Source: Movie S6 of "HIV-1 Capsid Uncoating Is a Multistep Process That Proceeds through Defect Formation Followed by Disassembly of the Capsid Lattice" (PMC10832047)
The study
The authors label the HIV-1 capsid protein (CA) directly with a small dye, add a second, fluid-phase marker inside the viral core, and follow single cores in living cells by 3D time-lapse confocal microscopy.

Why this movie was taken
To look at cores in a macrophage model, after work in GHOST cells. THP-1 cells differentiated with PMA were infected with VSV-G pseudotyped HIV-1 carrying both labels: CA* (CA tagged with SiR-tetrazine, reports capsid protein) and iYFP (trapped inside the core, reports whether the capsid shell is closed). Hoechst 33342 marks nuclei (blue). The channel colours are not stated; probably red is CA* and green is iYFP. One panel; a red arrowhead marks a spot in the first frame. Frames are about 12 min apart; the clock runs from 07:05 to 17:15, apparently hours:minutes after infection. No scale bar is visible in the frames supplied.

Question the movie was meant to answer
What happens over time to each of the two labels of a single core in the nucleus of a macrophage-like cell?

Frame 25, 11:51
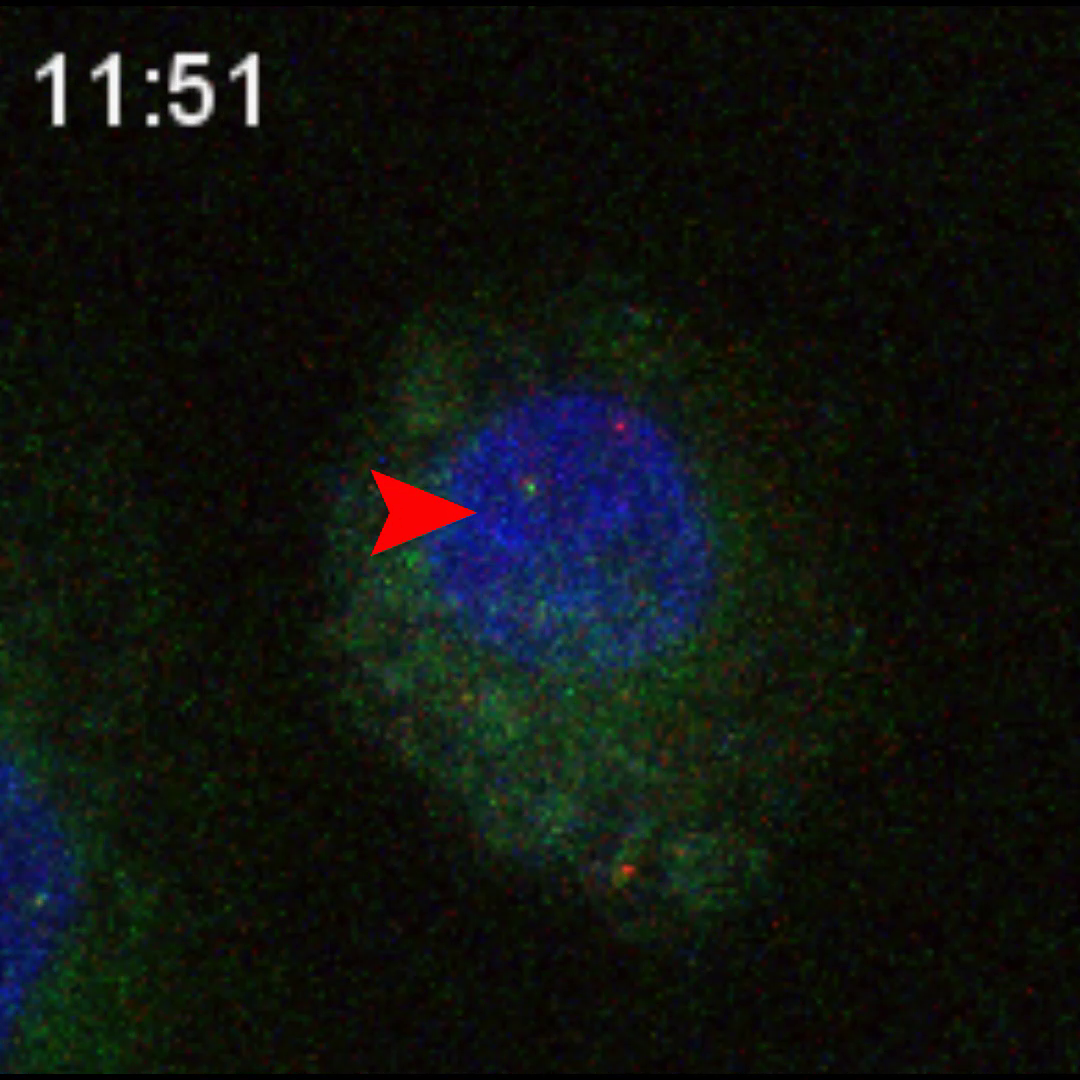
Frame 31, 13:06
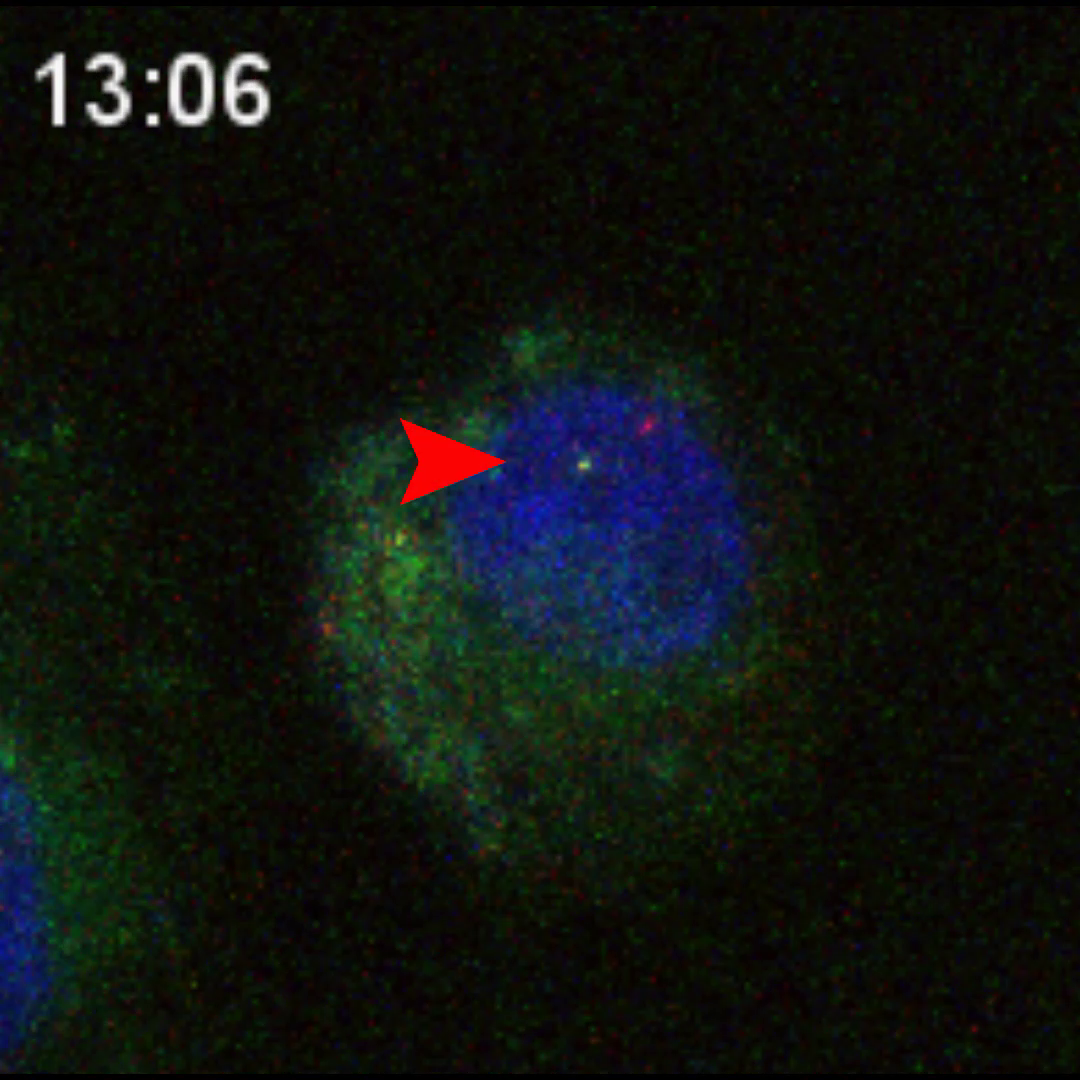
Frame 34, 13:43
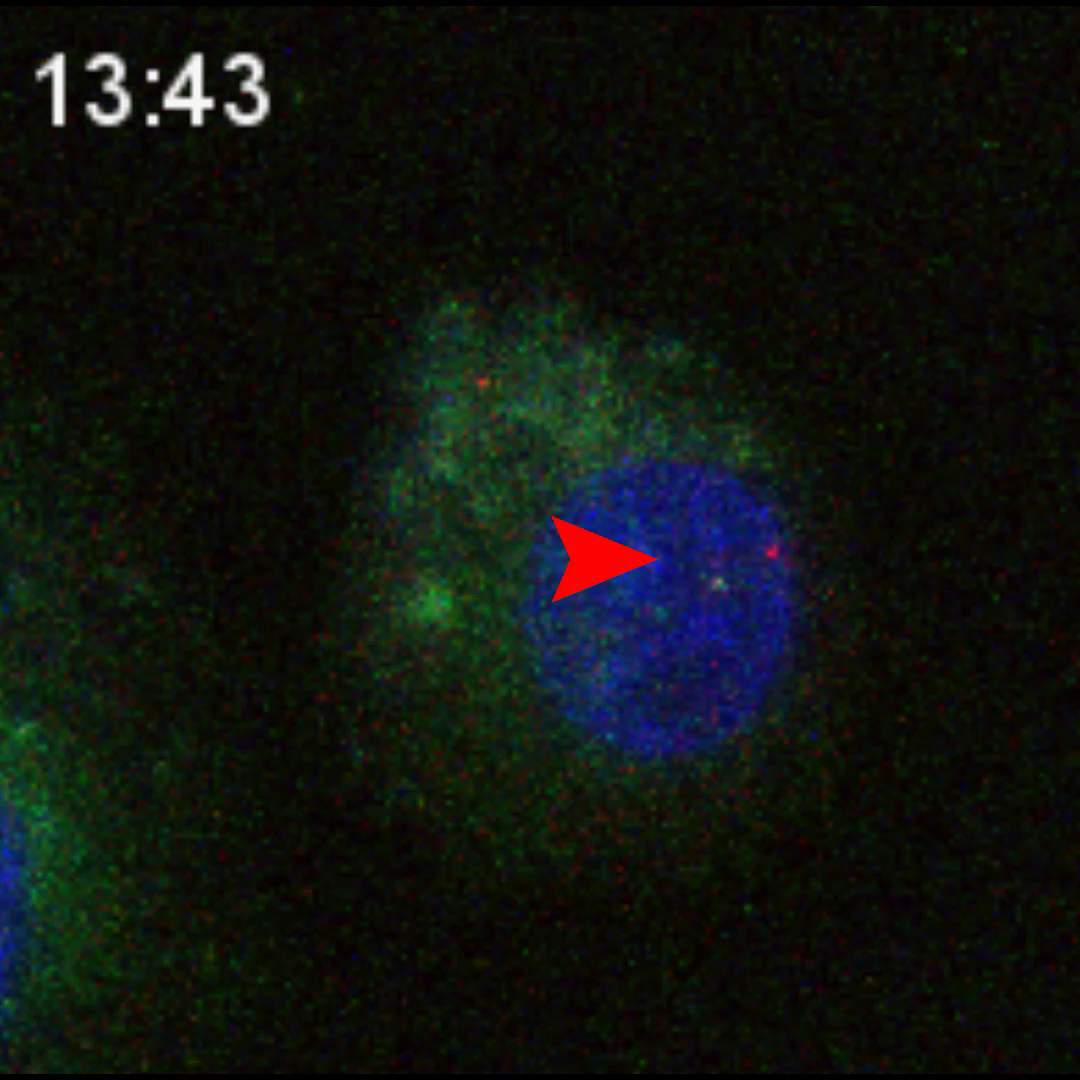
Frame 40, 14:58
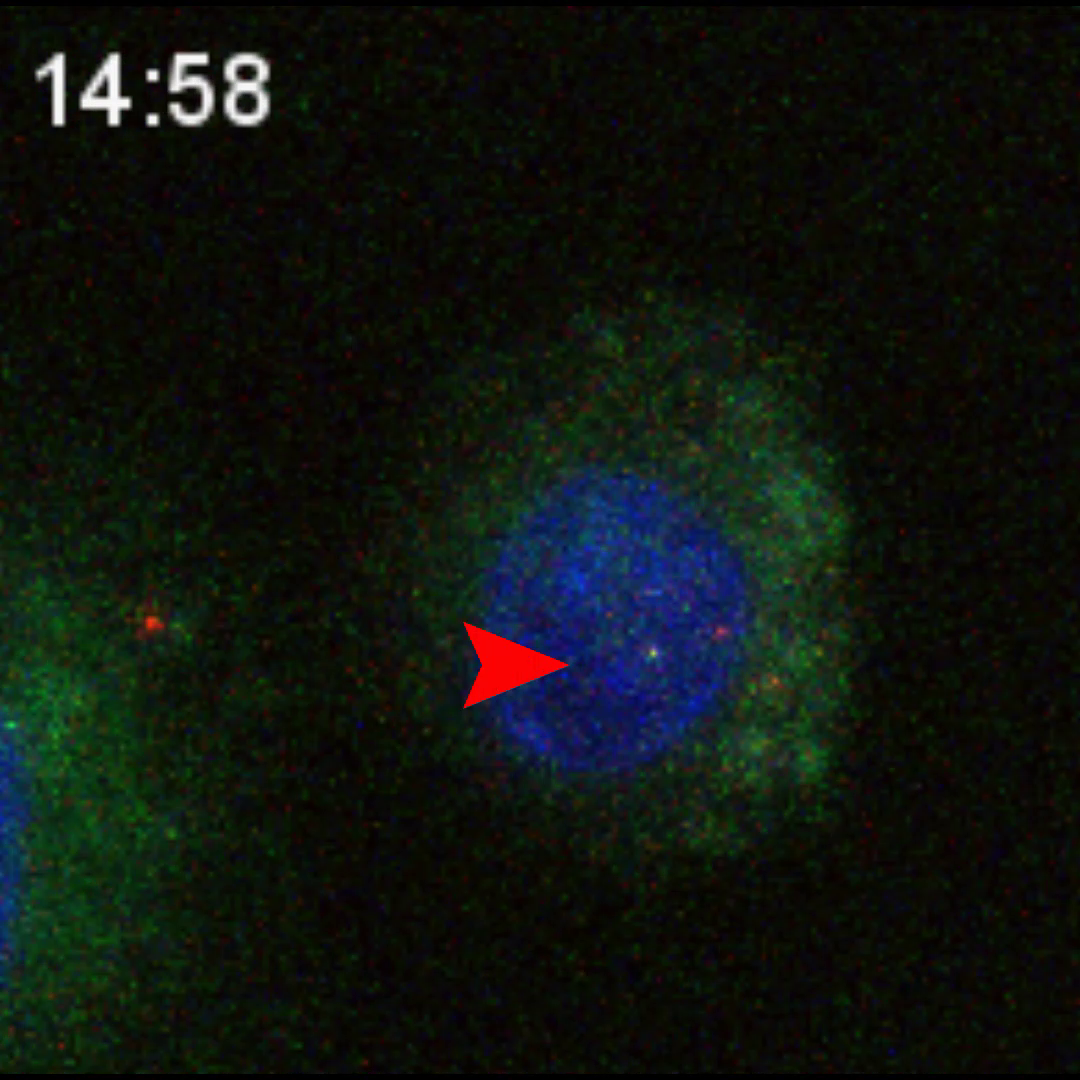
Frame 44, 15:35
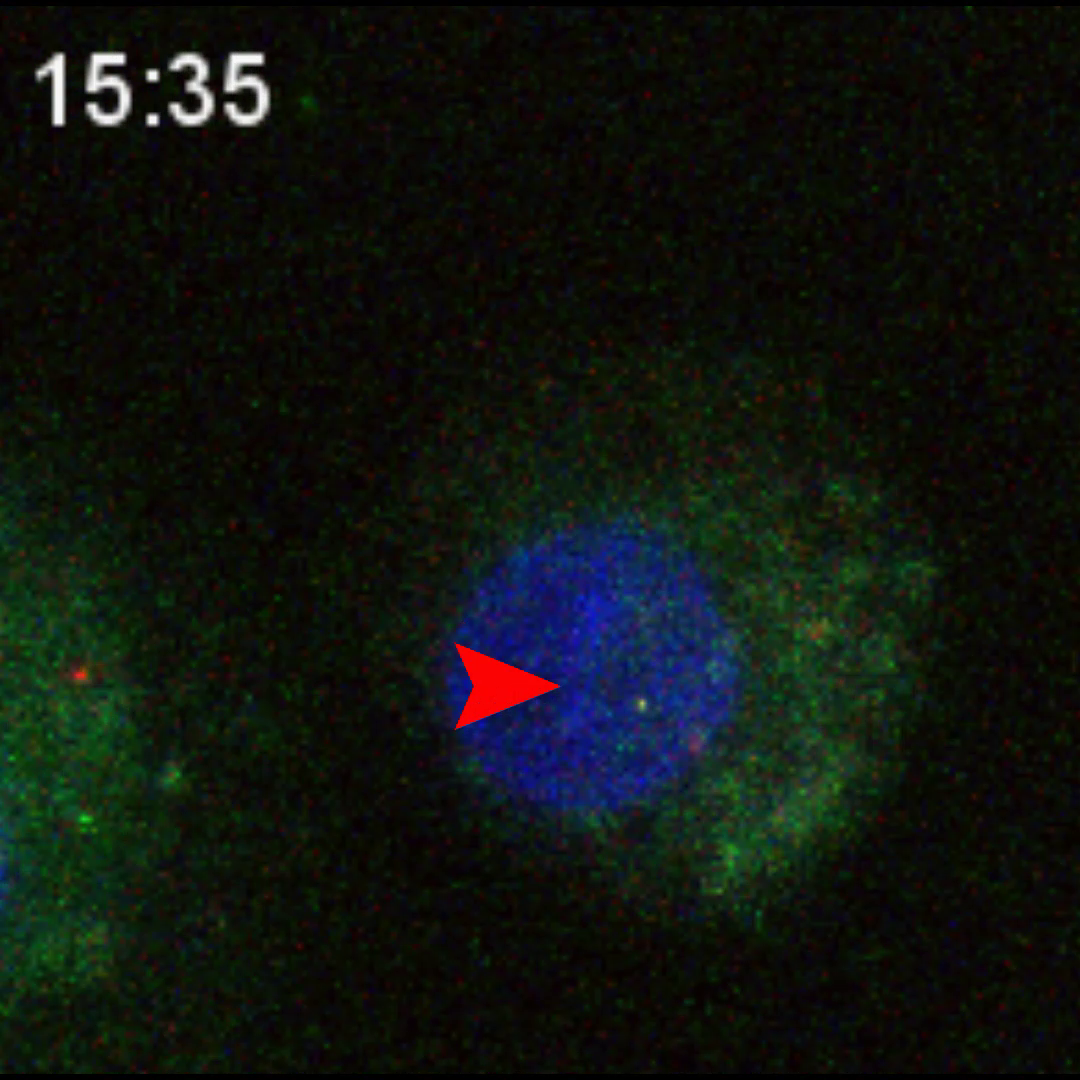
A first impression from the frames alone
Granular cytoplasm makes about one full clockwise circuit of the nucleus while the nucleus turns about half as far. Seen: the granular, organelle-rich side of the cell is below the nucleus at 11:51, to its left at 13:06, above it at 13:43-14:08, to its right at 14:58-15:35, and below it again at 16:25. That is close to one revolution in about 4.5 h. Over 11:51-16:00 the rim particle goes from the top of the nucleus, past the right side, to the bottom, roughly a half-turn in the same sense. The notes describe short swings and loose coupling but not this net one-way circulation with a slower nucleus. Known from other work: cytoskeletal motors can rotate nuclei. Inference: the cell's polarity axis may circulate and drag the nucleus with slip, or the weakly attached cell may roll as a whole. Differing turns for cytoplasm and nucleus argue against a purely rigid roll. One cell only; angles are rough estimates by eye.

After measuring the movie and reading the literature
Macrophage-like cell's contents circle its nucleus once
In one macrophage-like cell the organelle-rich side of the cytoplasm went about five-sixths of a turn clockwise round the nucleus in four and a half hours, while the nucleus itself turned roughly half as far, in bouts.

What cannot be tested comes first. This is one cell and one circuit, filmed in projection every 12 minutes with no cytoskeletal label, so cause and generality are open.

A macrophage-like cell carries its nucleus to one side and its organelles on the other. Here that arrangement does not stay put. From 11:51 to 16:25 the granular side passes from below the nucleus to its left, above, right and below again. Three intensity measures give 304-312 degrees clockwise, and registering the ring of cytoplasm from frame to frame gives 324. The first reader was right.

The nucleus turns the same way but less. Hoechst texture turns 140-160 degrees by 16:00, and a rim particle 143, so about half is fair. Two cautions apply. A second red spot makes the rim particle's last steps ambiguous; stopping at 15:35 the ratio is about 0.4. The virus core moved about 214 degrees by 15:47, more than the Hoechst, and its distance from the rim particle shrank, so some tilt or core movement is present.

As mechanism, steady drag does not fit. Nucleus and cytoplasm turn nearly together from 12:54 to 14:08 (116 against 136 degrees) and from 14:58 to 16:00 (76 against 67). Between these bouts the cytoplasm gains about 90 degrees while the nucleus hardly turns. Most of that gain falls in a single interval, when the nucleus lies close to the cell centre. The pole may therefore have collapsed and re-formed, rather than slipped past a pivoting nucleus. Nor is motion one-way throughout: before 09:00 both turn counterclockwise, and then the granular side flips with no traceable sweep.

A rigid spin is excluded by the unequal angles, and field rotation by the neighbour, which stays at the left edge. The best reading is a cell that keeps re-aiming its polarity axis with a partly coupled nucleus. A persistent random walk could give one such turn (p = 0.14 with 50-minute persistence), so a dedicated rotor is not shown.

The authors mention nuclear rotation only in GHOST cells, and Figure 7A crops the cytoplasm away. None of three GHOST movies shows a near-full circuit; Movie S4 shows nucleus and nearby cytoplasm turning together by 80-110 degrees. Medaka leukocytes are already known to move their microtubule centre round a nucleus that also rotates. What is left as new is one cultured THP-1 example with unequal angles. Its practical message is that positions of virus cores in such nuclei need correction for nuclear turning.

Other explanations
1) Rigid in-plane spin of the whole cell: nucleus and cytoplasm differ by about 140-160 deg over 11:51-16:00. About 0.05 as sole cause. 2) Tilted-axis 3D rolling or tumbling seen in projection: for, core-rim distance shrinks, core angle exceeds Hoechst angle, limited Z; against, Hoechst matches after a pure in-plane turn with one best peak and rim radius is steady. About 0.15 as main cause; some tilt is likely. 3) Organelle redistribution as the nucleus shifts across the cell, without circulation of an axis: for, the 09:09-09:46 flip and the 14:45-14:58 step with a near-central nucleus; against, a compact band through the rest. About 0.14 as main cause; probably part of the 14:08-14:58 gap. 4) Camera, field or editing artefact: neighbour stays at the left edge, nucleus and cytoplasm differ, repeats removed. About 0.01. 5) Persistent random turning is not excluded and is compatible with the best explanation.

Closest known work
PMC4197085 (opened): in medaka leukocytes in vivo (7 cells) the MTOC keeps changing angle round the nucleus, possibly through nuclear displacement plus strong rotational movement of both MTOC and nucleus, depending on ROCK and the PAR complex. Same: myeloid cells, organelle-side repositioning with nuclear rotation. Different and left as new: a THP-1 macrophage-like cell in culture, a near-full circuit over hours, and unequal measured angles for nucleus and cytoplasm, in one cell. PMC10832047 (source, opened): GHOST nuclear rotation only. PMC6357990 (opened, no match for rotation). PMC11068741 (THP-1 amoeboid migration, search listing only). Fibroblast nuclear rotation by dynein or actomyosin is recalled; searches and two guessed ids did not find those papers, so this is unchecked.

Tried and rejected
Steady half-speed drag: rejected. One-way circulation throughout: rejected. Smooth orbit of the nucleus: rejected at 14:33-14:58, where it nears the centre. Core angle and core-rim vector as rigid rulers: rejected, length and angle disagree with Hoechst. Chained Hoechst alone: drifts up to about 30 deg. Hoechst 36-to-46 (120 or -60) and 25-to-30 (140 or 28) were ambiguous and not used. Footprint shrinkage before the turn: not claimed, threshold open to bleaching. Movie S7 angles: poor segmentation. A synthetic-rotation control was drafted but not reported; the method's visible positive cases are the 30-to-34 and 34-to-36 turns (r 0.67-0.68).

